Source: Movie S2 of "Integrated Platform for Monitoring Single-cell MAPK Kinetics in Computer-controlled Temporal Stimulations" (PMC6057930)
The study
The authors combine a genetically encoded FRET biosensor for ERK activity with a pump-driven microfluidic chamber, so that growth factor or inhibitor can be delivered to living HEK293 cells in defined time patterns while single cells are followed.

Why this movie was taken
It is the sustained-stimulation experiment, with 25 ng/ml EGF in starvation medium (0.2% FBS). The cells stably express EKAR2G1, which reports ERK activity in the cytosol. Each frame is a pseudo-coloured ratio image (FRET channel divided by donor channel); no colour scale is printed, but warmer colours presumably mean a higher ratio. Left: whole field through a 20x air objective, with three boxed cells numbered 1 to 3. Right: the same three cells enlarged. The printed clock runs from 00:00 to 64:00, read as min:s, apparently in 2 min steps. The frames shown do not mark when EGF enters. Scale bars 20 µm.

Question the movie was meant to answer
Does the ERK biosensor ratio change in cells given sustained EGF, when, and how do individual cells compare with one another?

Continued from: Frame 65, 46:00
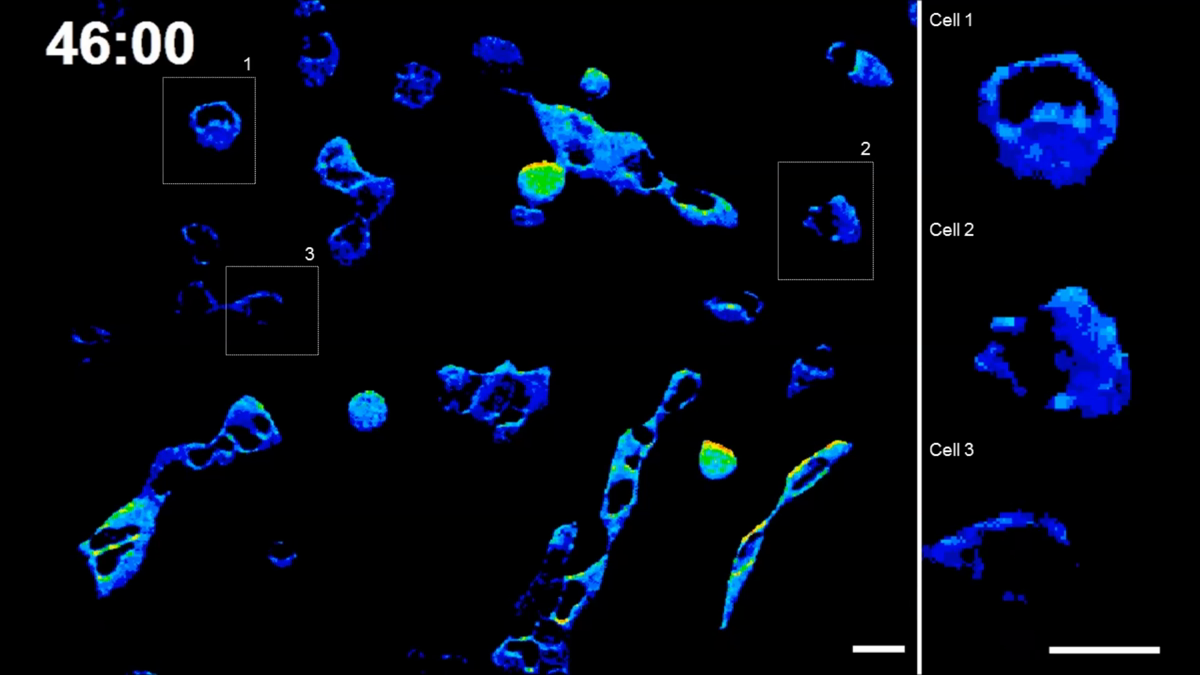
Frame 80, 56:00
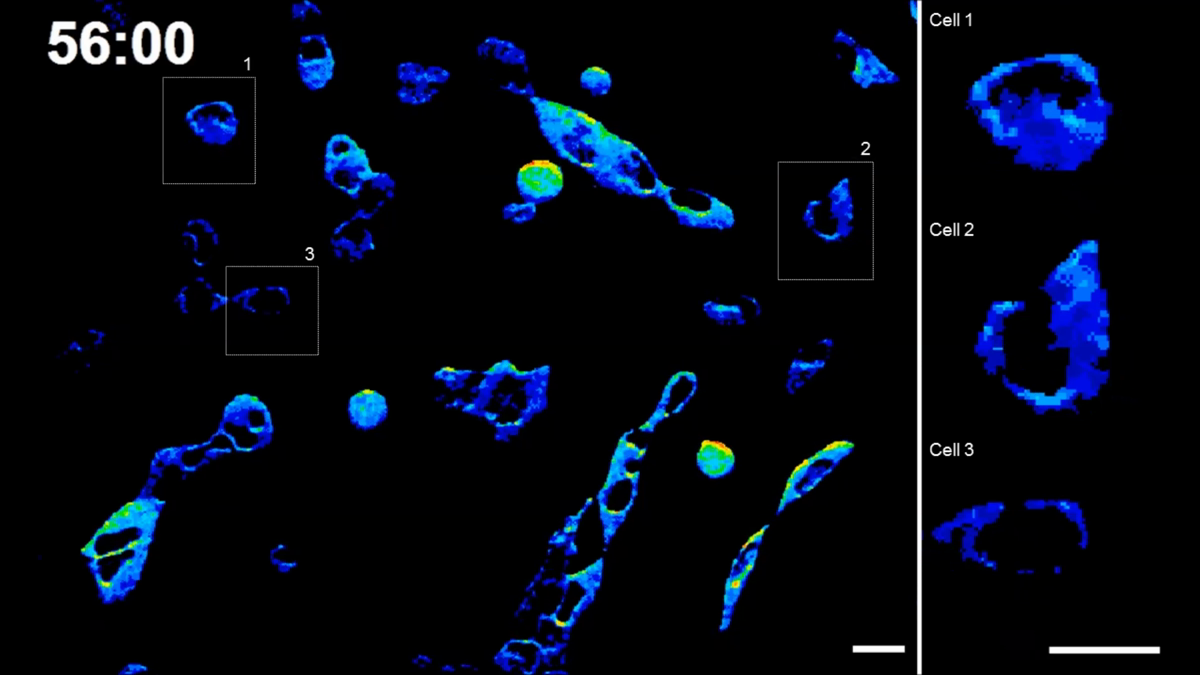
ERK activity stays at the low plateau for another ten minutes, about half an hour after the decline began. Cell 1 and cell 2 show slightly raised patches around 50:00 that fade again, within their usual flicker. Cell 3 stays low even as its rim becomes more complete, and the central cluster remains moderate. Kinase and phosphatase action on the sensor are probably still balanced, with no sign of a second ERK wave.

Cell contacts change while this balance holds. The thin bridge joining the two remaining arms of the branched group parts at about 52:00 and is still open at 56:00, although a strand too faint for the display could persist. The rounded high cell separates from the central cluster between 52:00 and 56:00, and the cluster draws out into a narrower spindle. These changes probably reflect adhesion release and actomyosin tension, and none brings a lasting ratio change. By 50:00 cell 2 pushes out a pointed end, which it keeps, probably by local actin assembly.

The low-ratio cell at the cluster's tip has been tethered there by a thin neck since the start; its dim rim only fades and reappears near the display cutoff. It stays low beside a higher-ratio neighbour, which weakens my opening idea that contact alone keeps clustered cells high.

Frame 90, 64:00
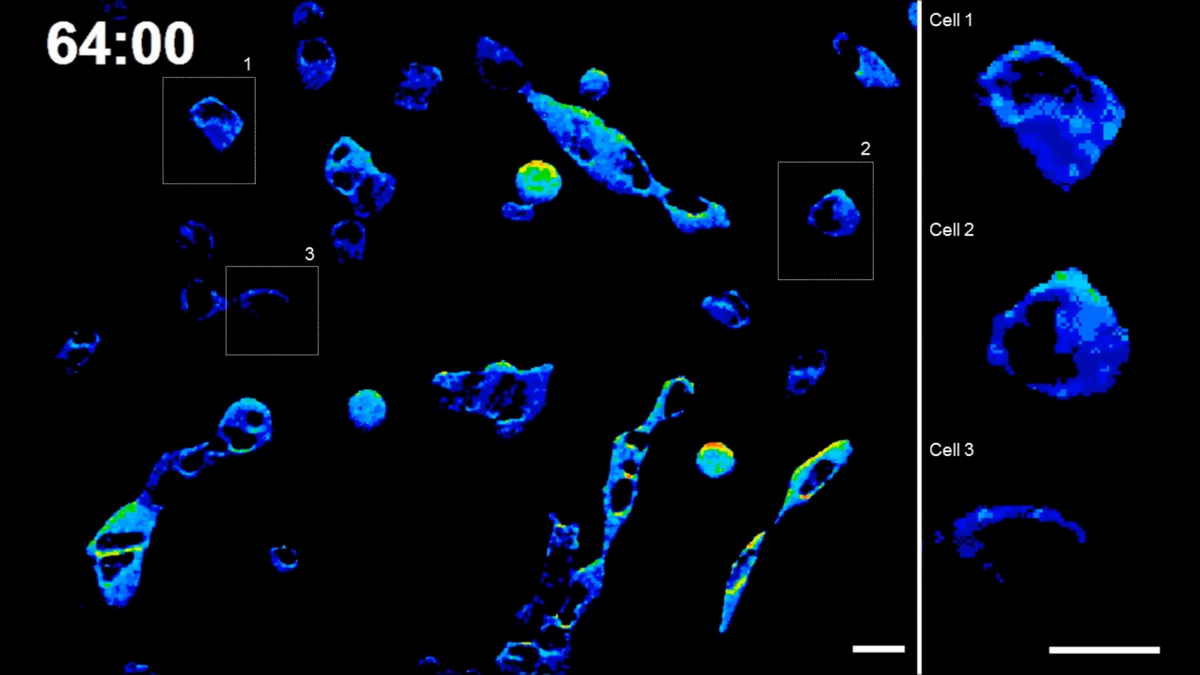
ERK activity ends the movie on its low plateau, with no second population-wide rise. Cell 1 grows a blunt point but stays low, and cell 3 keeps only one arc of its rim, again without a rise.

Cell 2 draws in its pointed end between 56:00 and 62:00 and rounds up, probably by actomyosin contraction as adhesions release. A raised cap forms along its upper edge and lasts to 64:00, longer than its earlier flickers. A local ERK pulse is possible, but the cap forms on the same side as those of the compact cells, so thicker cytoplasm plus channel misalignment is likelier. The two arms of the branched group stay parted by about 5 µm, without a lasting rise in either.

Overall, most cells answered EGF within one sampling step, gained a similar increment, and returned to near their own baselines in roughly 10 to 14 minutes. They differed mainly in the level they started from and went back to. The short-lived EGF mark, the uniform decline and the lack of any later wave together fit a brief EGF exposure better than adaptation to sustained EGF, although the frames do not report the ligand itself.

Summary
HEK293 cells relay EGF, from other work, through its receptor, Ras, Raf and MEK to ERK. ERK phosphorylates cytosolic EKAR2G1 and phosphatases reverse this, so the FRET ratio reports their balance. From 00:00 to 18:00, most cells stayed near individual baselines, with some clustered, elongated or compact cells already higher. At 20:00, as the +EGF mark appeared, the ratio rose in most cells by a similar amount. It then fell; a sharper dip at 22:00 was shared by a cell that had not responded and is probably a disturbance. Typical responders kept about 70% of their rise at 24:00, 20% at 28:00 and none by 32:00, when the joined central cells too were at their own moderate baseline. The low plateau lasted to 64:00 without a second shared wave. Cells kept changing shape and some parted from neighbours, mostly without matching ratio changes. The mark disappears at 28:00. In the paper's companion movie the mark stays on, and cells decline more slowly and less uniformly, some rising again. This movie therefore looks like a brief EGF exposure despite its sustained label. Loss of ligand probably ends the response, with feedback and receptor internalisation possibly assisting.

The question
The ratio does change, but the movie probably does not show sustained EGF. Onset is clear: cells 1 and 2 are low at 18:00 and strongly raised at 20:00, although 2 min sampling hides the true delay and peak. The response is transient, as 20:00, 28:00 and 46:00 show. Cells 1 and 2 respond similarly. Cell 3 rises less, but its thin, cutoff-limited rim makes its amplitude unreliable. The joined central cells peak higher chiefly because they start higher; their gain is similar and they return to their own baseline. An isolated rounded cell barely responds. The missing colour scale, absent unstimulated control, the disturbance at 22:00 and the unmeasured EGF concentration prevent firm conclusions about amplitude, or about adaptation to sustained EGF.

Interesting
First, rounded cells seem uncoupled from the population. One arm of the branched group lets go between 18:00 and 20:00 and is nearly circular by 38:00. The compact cell under the cluster climbs before EGF, is rounding as EGF arrives and separates from the cluster by 56:00. Both stay high long after other cells have returned to baseline. They could be entering mitosis, detaching or dying, or thickness could distort the ratio. Confidence is high for rounding, low for cause. A DNA marker, viability dye and phosphorylation-dead sensor would help.

Second, the speed and uniformity of the decline suggest a pulse. In PC-12 cells, brief EGF pulses also give homogeneous desensitisation while sustained EGF gives mixed responses (PMC4670727). Confidence is moderate to high that exposure was brief, low for its exact length. A tracer dye in the EGF line, and pulse and sustained delivery to the same cells, would test it.

Third, several clustered or elongated cells start and finish higher, suggesting persistent differences in ERK set point, perhaps from adhesion, autocrine ligand or phosphatase level. Confidence is moderate for persistence and low for mechanism, since sensor expression could contribute. MEK inhibition of the same cells would reveal the ERK-dependent part: in the paper's inhibitor recording U0126 lowers the cell-body ratio but leaves high upper rims, which are therefore probably misalignment. EGFR inhibition and phospho-ERK staining would probe the source.

